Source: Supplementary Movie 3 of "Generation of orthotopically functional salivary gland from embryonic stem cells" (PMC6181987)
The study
The authors culture mouse embryonic stem cells as 3D aggregates, steer them towards oral ectoderm, infect the outer layer with adenoviruses encoding Sox9 and Foxc1, and grow it with FGF7 and FGF10. Tissue dissected from the protruding regions of these aggregates, called iSG, is then tested in culture and after transplantation.

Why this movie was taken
It belongs to a set testing the calcium response to carbachol, a muscarinic receptor agonist. iSG tissue was loaded with Fluo-4 (green, brighter when intracellular calcium rises) and imaged on a confocal microscope. Here it was pretreated with atropine, a muscarinic antagonist (0.1 µM, added 15 min before), then given 100 µM carbachol. Companion movies use 100 or 10 µM carbachol without atropine. Single panel; no labels, clock or scale bar are visible in the first and last frames. Frame interval, moment of carbachol addition and stem cell line are not stated for this movie.

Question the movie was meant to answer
How does Fluo-4 fluorescence in atropine-pretreated tissue behave over the recording with carbachol, and where, if anywhere, does it change?

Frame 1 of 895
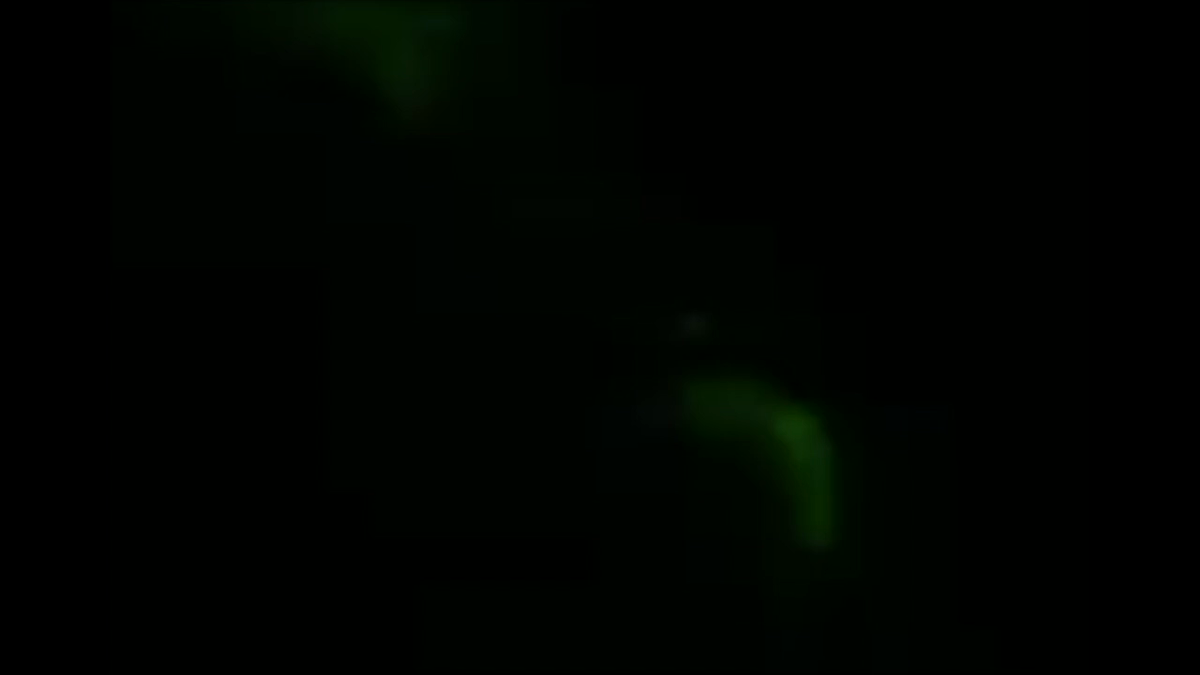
The iSG tissue is at low, resting Fluo-4 fluorescence, which suggests low cytosolic calcium in most cells. The dye reports a faint curved band of tissue, a little brighter at its bend, and a second, fainter piece some distance away. The brighter spot could be cells with higher calcium, but thicker tissue, better dye loading or better focus would look the same. Single cells, acini and ducts cannot be told apart here.

In native salivary glands, parasympathetic acetylcholine acts on M3 and M1 muscarinic receptors of acinar cells. Gq and phospholipase C then make IP3, which releases calcium from the endoplasmic reticulum, and store-operated entry sustains the rise (PMC12939591). Calcium opens apical chloride and basolateral potassium channels, and sodium and water follow into the lumen as saliva. Carbachol mimics acetylcholine but resists cholinesterase.

The experiment asks whether a carbachol response in this stem-cell-derived tissue needs muscarinic receptors. Atropine binds M3-type receptors with sub-nanomolar affinity in other glandular epithelium (PMC1079883), so 0.1 µM should already occupy nearly all of them, and a flat signal would fit receptor block. The block is competitive, however, so 100 µM carbachol could still give a weakened or delayed response. Carbachol's addition time is not stated, so I take this frame only as the starting reference.

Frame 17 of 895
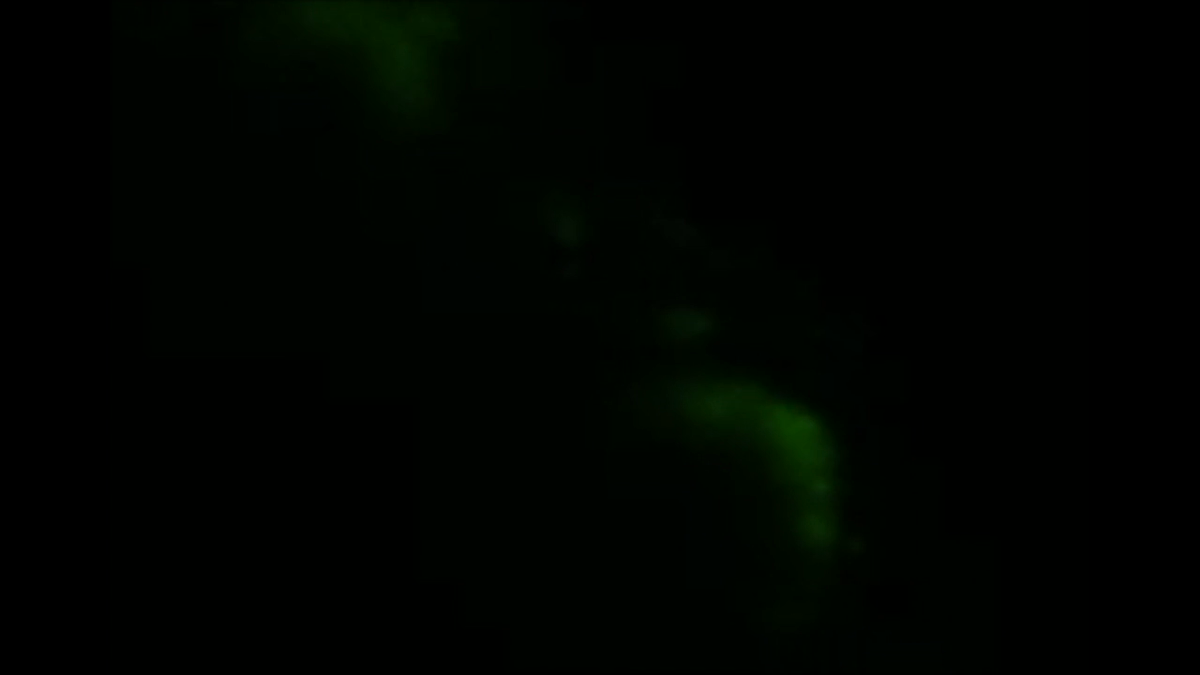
The iSG tissue stays near its resting Fluo-4 level, with no convincing calcium rise. The bend of the band looks slightly brighter and its limb now resolves into small patches, but this detail appears in one early step, along with faint spots elsewhere, and then holds or softens slightly. A calcium wave would be expected to spread from cell to cell, and a release transient to peak and decay. Video compression resolving dim detail after the first frames explains the step better, although a very small calcium rise cannot be excluded.

The patches probably reflect cells or clusters that differ in dye loading, depth or resting calcium. Faint spots between the band and the distant piece suggest that both could belong to one larger, poorly loaded or out-of-focus tissue, so my earlier "second piece" may not be separate. Because the time of carbachol addition is unknown, this quiet stretch cannot yet be credited to atropine. It is a better baseline than the first frame.

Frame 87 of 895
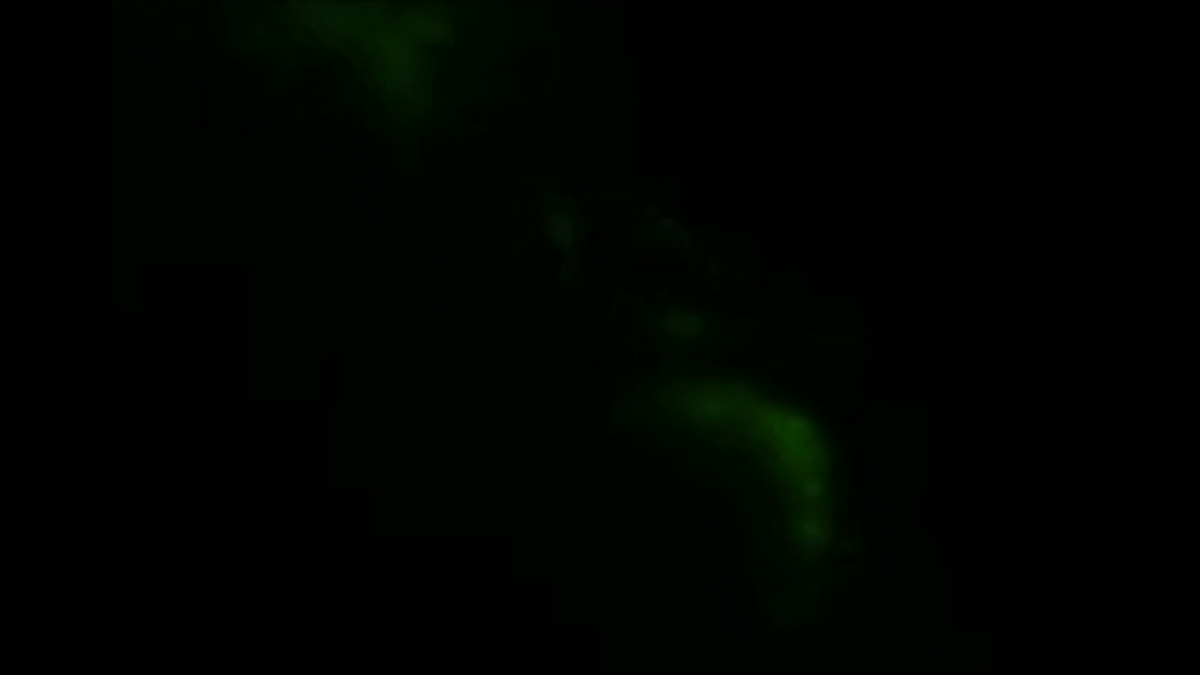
The iSG tissue remains at rest, with no sign of calcium release spreading through it. Fluo-4 at the bend of the band does not brighten and falls by about 7%, and the rest of the band falls by a few per cent. No patch along the limb flashes and decays, and the faint spots and distant piece stay about as dim as before. The band and spots drift together slowly and steadily in one direction, which points to movement of the sample or stage rather than contraction of some cells.

The slight dimming is probably bleaching, dye leak or a small focus change. A fall in resting calcium is possible, but a single-wavelength dye cannot separate these. Quiet cells would fit atropine holding muscarinic receptors inactive, but equally cells that have not yet met carbachol. The longer baseline does weaken the idea that the small early brightening began a calcium response, since nothing built on it.

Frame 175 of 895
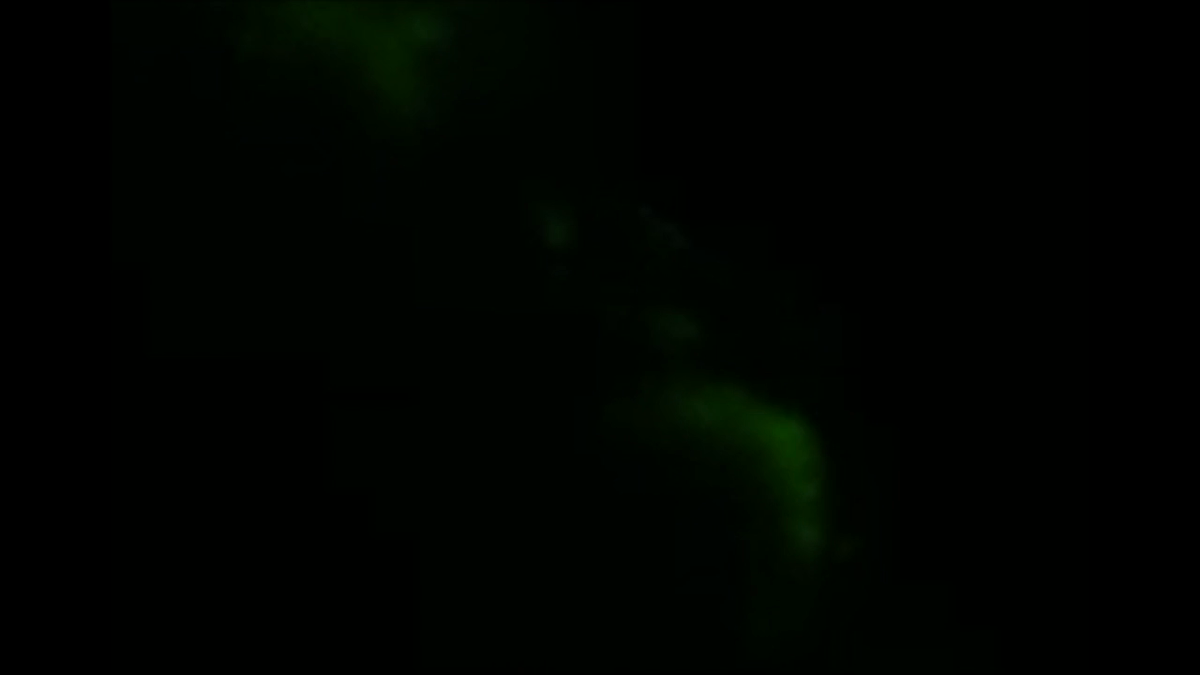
The iSG tissue still shows no calcium response: Fluo-4 at the bend of the band keeps fading, by about 6% since the last note. The arm and limb leading away from the bend, the small nearby spot and the broad part of the distant piece also fade by a few per cent or more. No patch of the band rises and decays, and no brightening travels along it. The tissue keeps drifting slowly as a whole, so bleaching or dye loss, with some change in focus, probably accounts for the weaker signal.

The quiet stretch now covers about a fifth of the recording. It argues against frequent, large spontaneous calcium oscillations in the visible cells, though poorly loaded cells could hide small ones. That steadiness would make a later carbachol-evoked rise easier to recognise. It still cannot show whether atropine is blocking receptors or carbachol has not yet arrived.

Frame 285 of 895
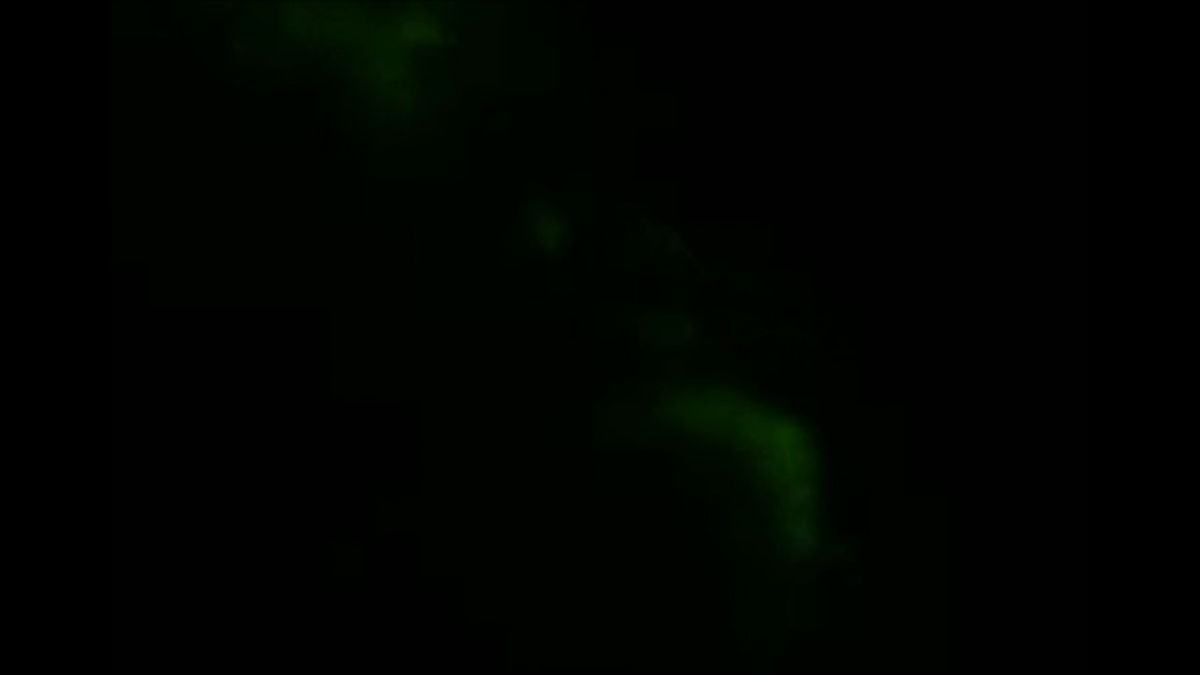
The iSG tissue remains without a visible calcium response through nearly a third of the recording, and this stretch probably includes the time when one was due. In the two companion recordings without atropine, which have the same number of frames, Fluo-4 starts to rise near frame 250 with 100 µM carbachol and around frame 265 with 10 µM. By frame 285 the 100 µM tissue has about doubled its signal. Here the bend and both limbs of the band pass through the same frames with no upward step and end about 5 to 8% dimmer than in the last note. If carbachol was added on the same schedule, which is not stated, the cells did not give the release that similar iSG tissue gives.

The small spot beside the band and the broad part of the distant piece also fade. A spot on the distant piece and another between it and the band instead brighten by roughly a tenth, gradually and starting well before frame 250, so this is probably focus or a slow local change rather than an evoked rise. Elsewhere the gradual loss has no preceding peak, so bleaching, dye leak or focus drift is the likelier cause than the decay of a calcium transient.

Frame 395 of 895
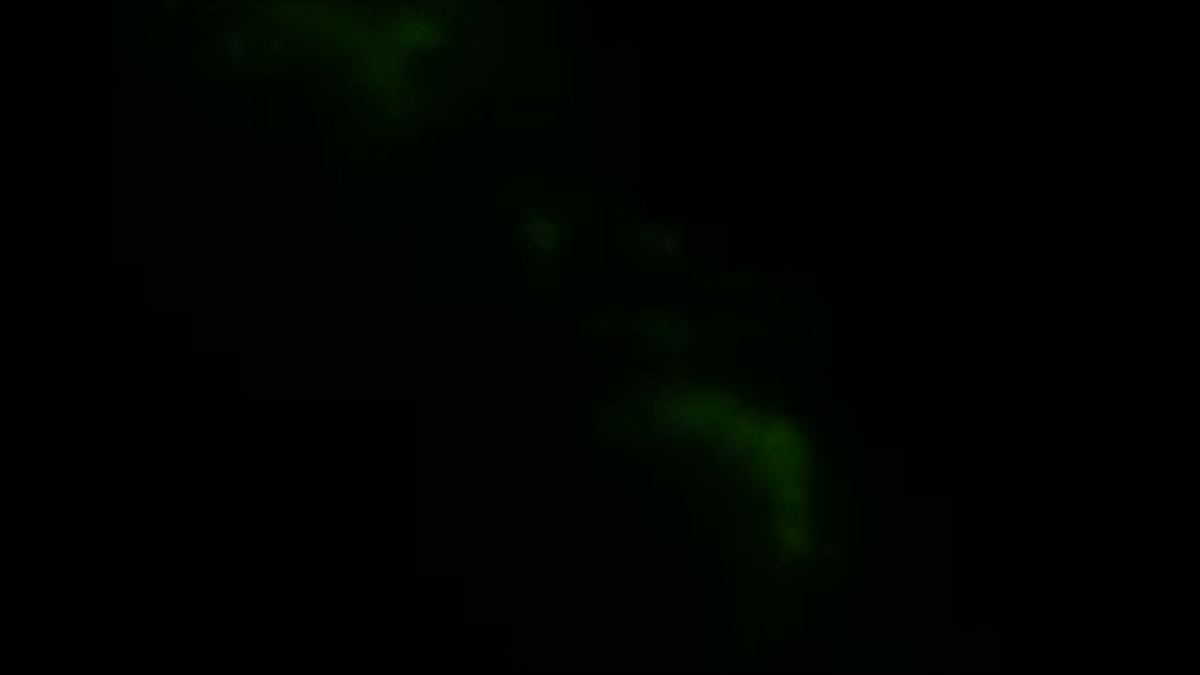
The iSG tissue still shows no evoked calcium response at about 44% of the recording. In the companion tissue given 100 µM carbachol without atropine, Fluo-4 peaks near frame 285 and has fallen only about halfway back by frame 379, and with 10 µM the peak comes near frame 319. Over these frames the bend and lower limb here only fade, by about 6% each. The free end of the upper arm steps up by about 6% near frame 379, at a moment when the whole video picture is refreshed, so compression explains it better than calcium release. One spot between the band and the distant piece gains slowly, without a sudden onset or recovery.

The cells are probably holding cytosolic calcium low, with pumps returning it to the endoplasmic reticulum and out of the cell, and with too little IP3 to trigger a visible release. That is what muscarinic block would produce. Cells that had not met carbachol would look the same, but that is less likely if all three recordings followed one schedule. The slow dimming could hide a weak response that escaped atropine, while a doubling should still stand out.

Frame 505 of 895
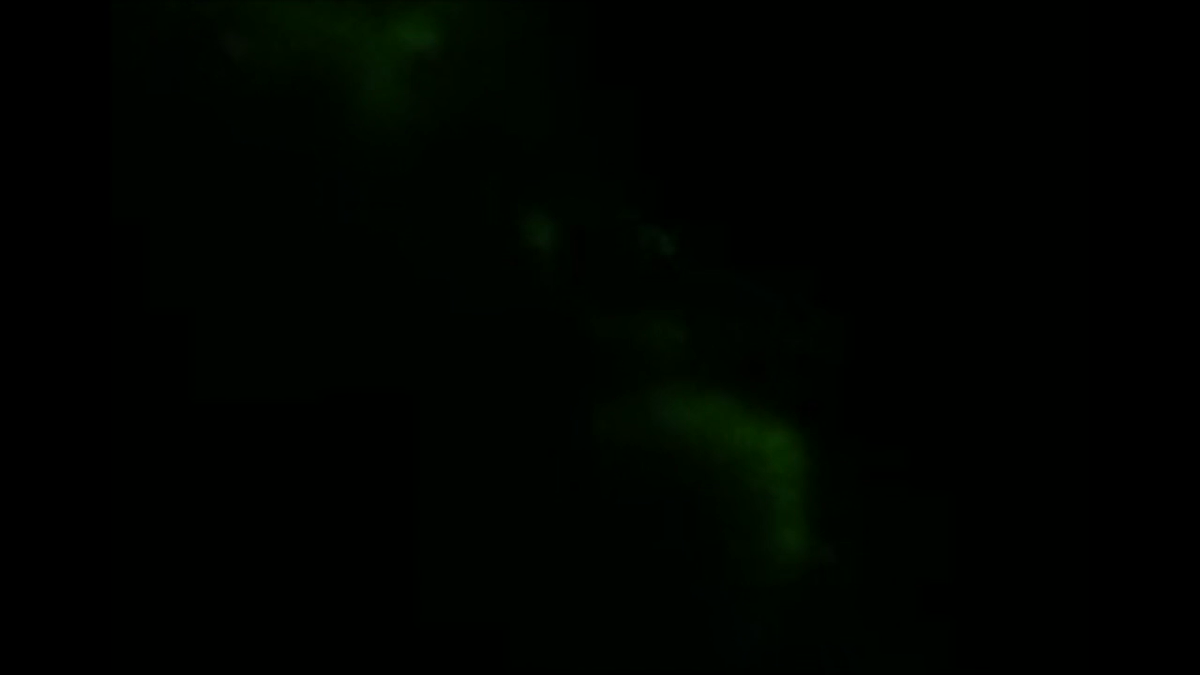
One small group of cells at the tip of the band's lower limb brightens, while the rest of the iSG tissue stays at its resting level past the midpoint of the recording. The tip's Fluo-4 rises by roughly 15% between about frames 449 and 457, holds for some 20 frames, then falls partly back, with a brief second lift near frame 500. The adjoining limb and the bend do not change with it, and nothing spreads along the band. The quick onset and slower fall resemble a small local calcium event. A brighter cell drifting into focus, or video compression, could give the same picture, so confidence is low. It comes about 200 frames after the companion tissues respond and is far smaller than the doubling at 100 µM carbachol, so it does not look like that evoked response. Fading of the bend slows to about 2%.

Atropine's affinity makes strong suppression plausible. In other glandular cells its pA2 is about 9.4 (PMC1079883), so at equilibrium 0.1 µM would make 100 µM carbachol act like roughly 0.4 µM. The companion tissue gives only a modest response even to 10 µM, and slow unbinding of atropine would blunt a fast response further. A weak or late rise in a few cells remains possible.

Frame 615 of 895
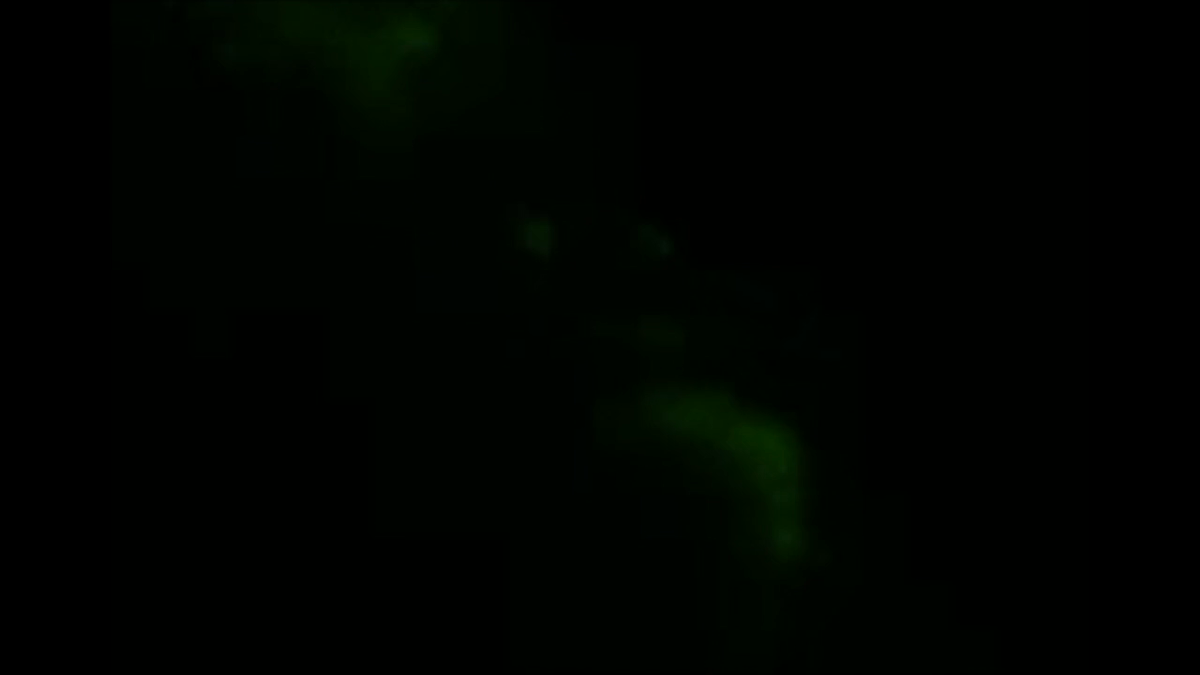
The iSG tissue remains near its resting calcium level at about 69% of the recording. The brightening at the limb tip subsides by about frame 550, so it lasted some 100 frames and never recruited its neighbours. Fluo-4 in the bend and both limbs of the band falls by about 4%. The broad distant piece and the spots between it and the band change little.

In native mouse submandibular acini, carbachol gives a peak within seconds and then a plateau above rest (PMC6706108). A missing plateau is a weak argument here, because the iSG tissue in the companion recordings does not hold a strong one. With 100 µM carbachol its signal is nearly back to baseline by about this frame. The stronger evidence is that the broad rise, which lasts well over 100 frames in those tissues, never appears in this one. If carbachol was added on the same schedule, atropine is probably keeping Gq signalling too weak to empty the stores. Poor dye loading or unresponsive cells in this particular piece could still look the same.

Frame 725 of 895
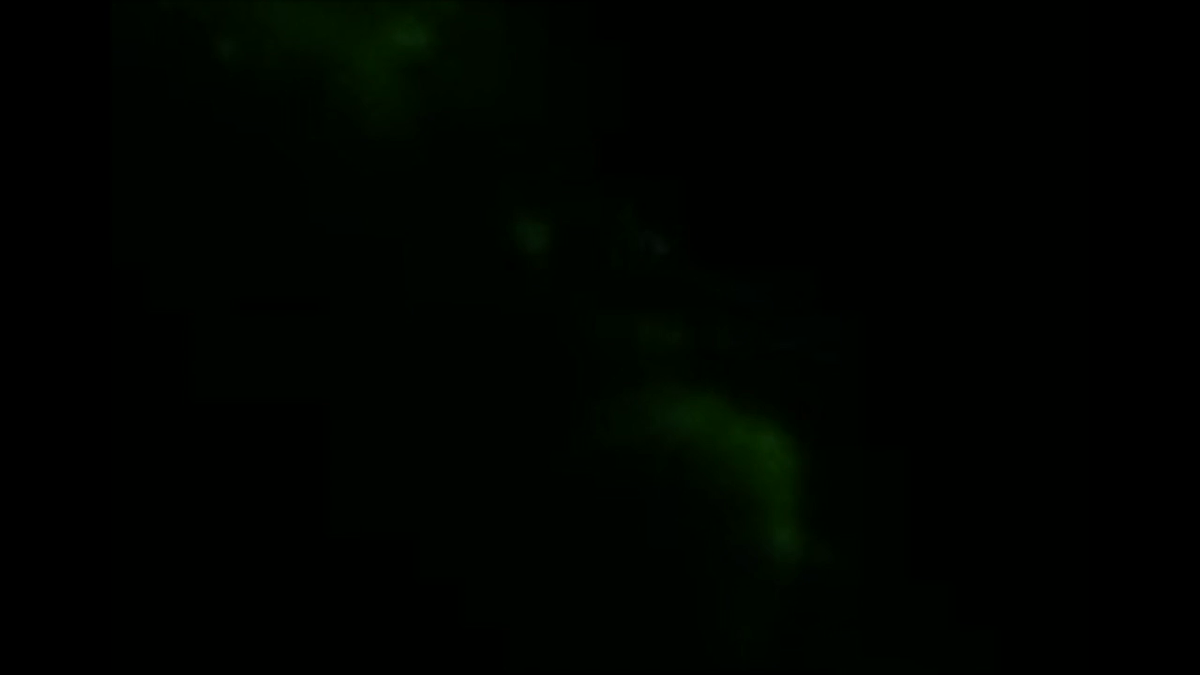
The iSG tissue still shows no tissue-wide calcium response at about 81% of the recording. Fluo-4 along the band stays level or dims by a few per cent. The limb tip lifts again from about frame 655, by roughly 5% and so less than before, and stays slightly raised with flicker. Its neighbours do not join, so a change in focus or a very small local calcium change could explain it. The spot on the distant piece and the one between it and the band stay level.

The absence of a late, creeping rise adds something. If carbachol is present, it should slowly gain receptors as atropine unbinds, until the two reach a competitive balance, and any escape from block could then appear as a gradual increase in calcium. The band as a whole shows no such trend, so either the balance still favours too little Gq signalling to release detectable calcium, or the recording is too short for the exchange. Cells unable to respond remain possible. Carbachol not yet added is less likely this late, since both companion tissues responded before a third of their recordings had passed.

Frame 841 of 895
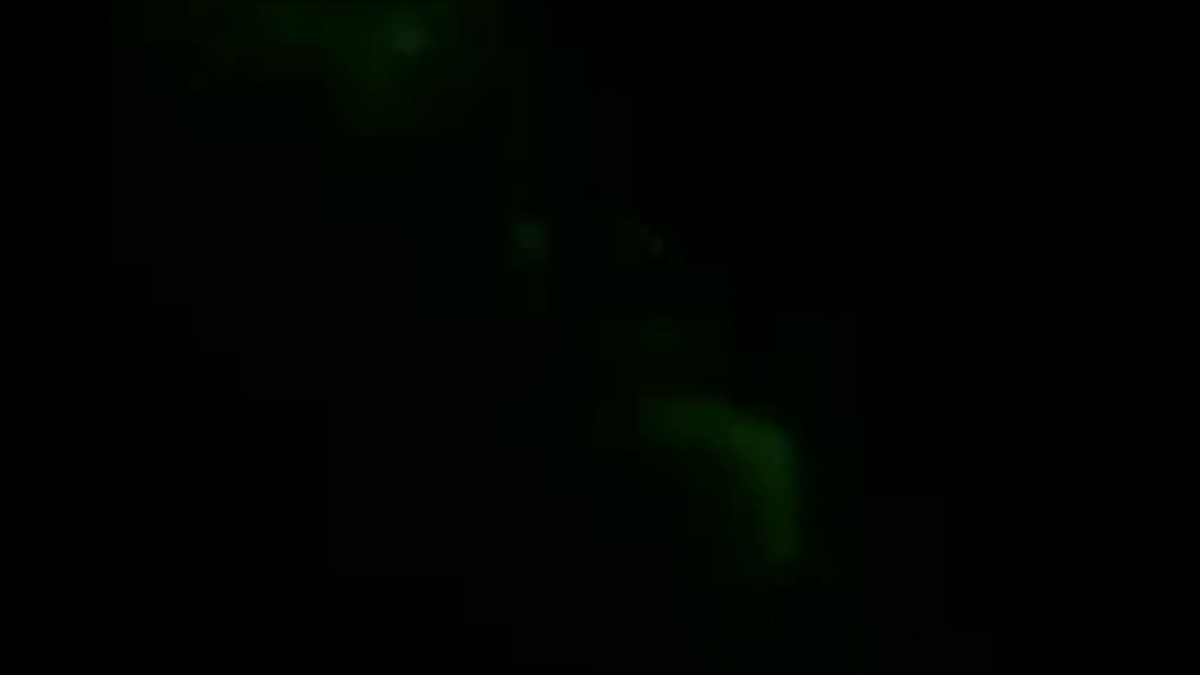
The iSG tissue remains without a tissue-wide calcium response at about 94% of the recording. Fluo-4 at the bend and lower limb holds level, and the limb tip loses about a tenth from its slightly raised level, starting near frame 735. The upper arm, the spot on the distant piece and the broader tissue around it drop in a step near frame 805. From that moment blocky edges and merged patches run across the whole picture, so video compression explains this step and it does not show cells changing together.

If carbachol is present, the visible cells have probably not raised calcium enough to drive much chloride secretion, although fluid flow is not measured here. This agrees with muscarinic block but does not prove it. A later stimulus that bypasses these receptors, such as ATP acting on purinergic receptors or a calcium ionophore, would test whether the same cells and dye can still respond.

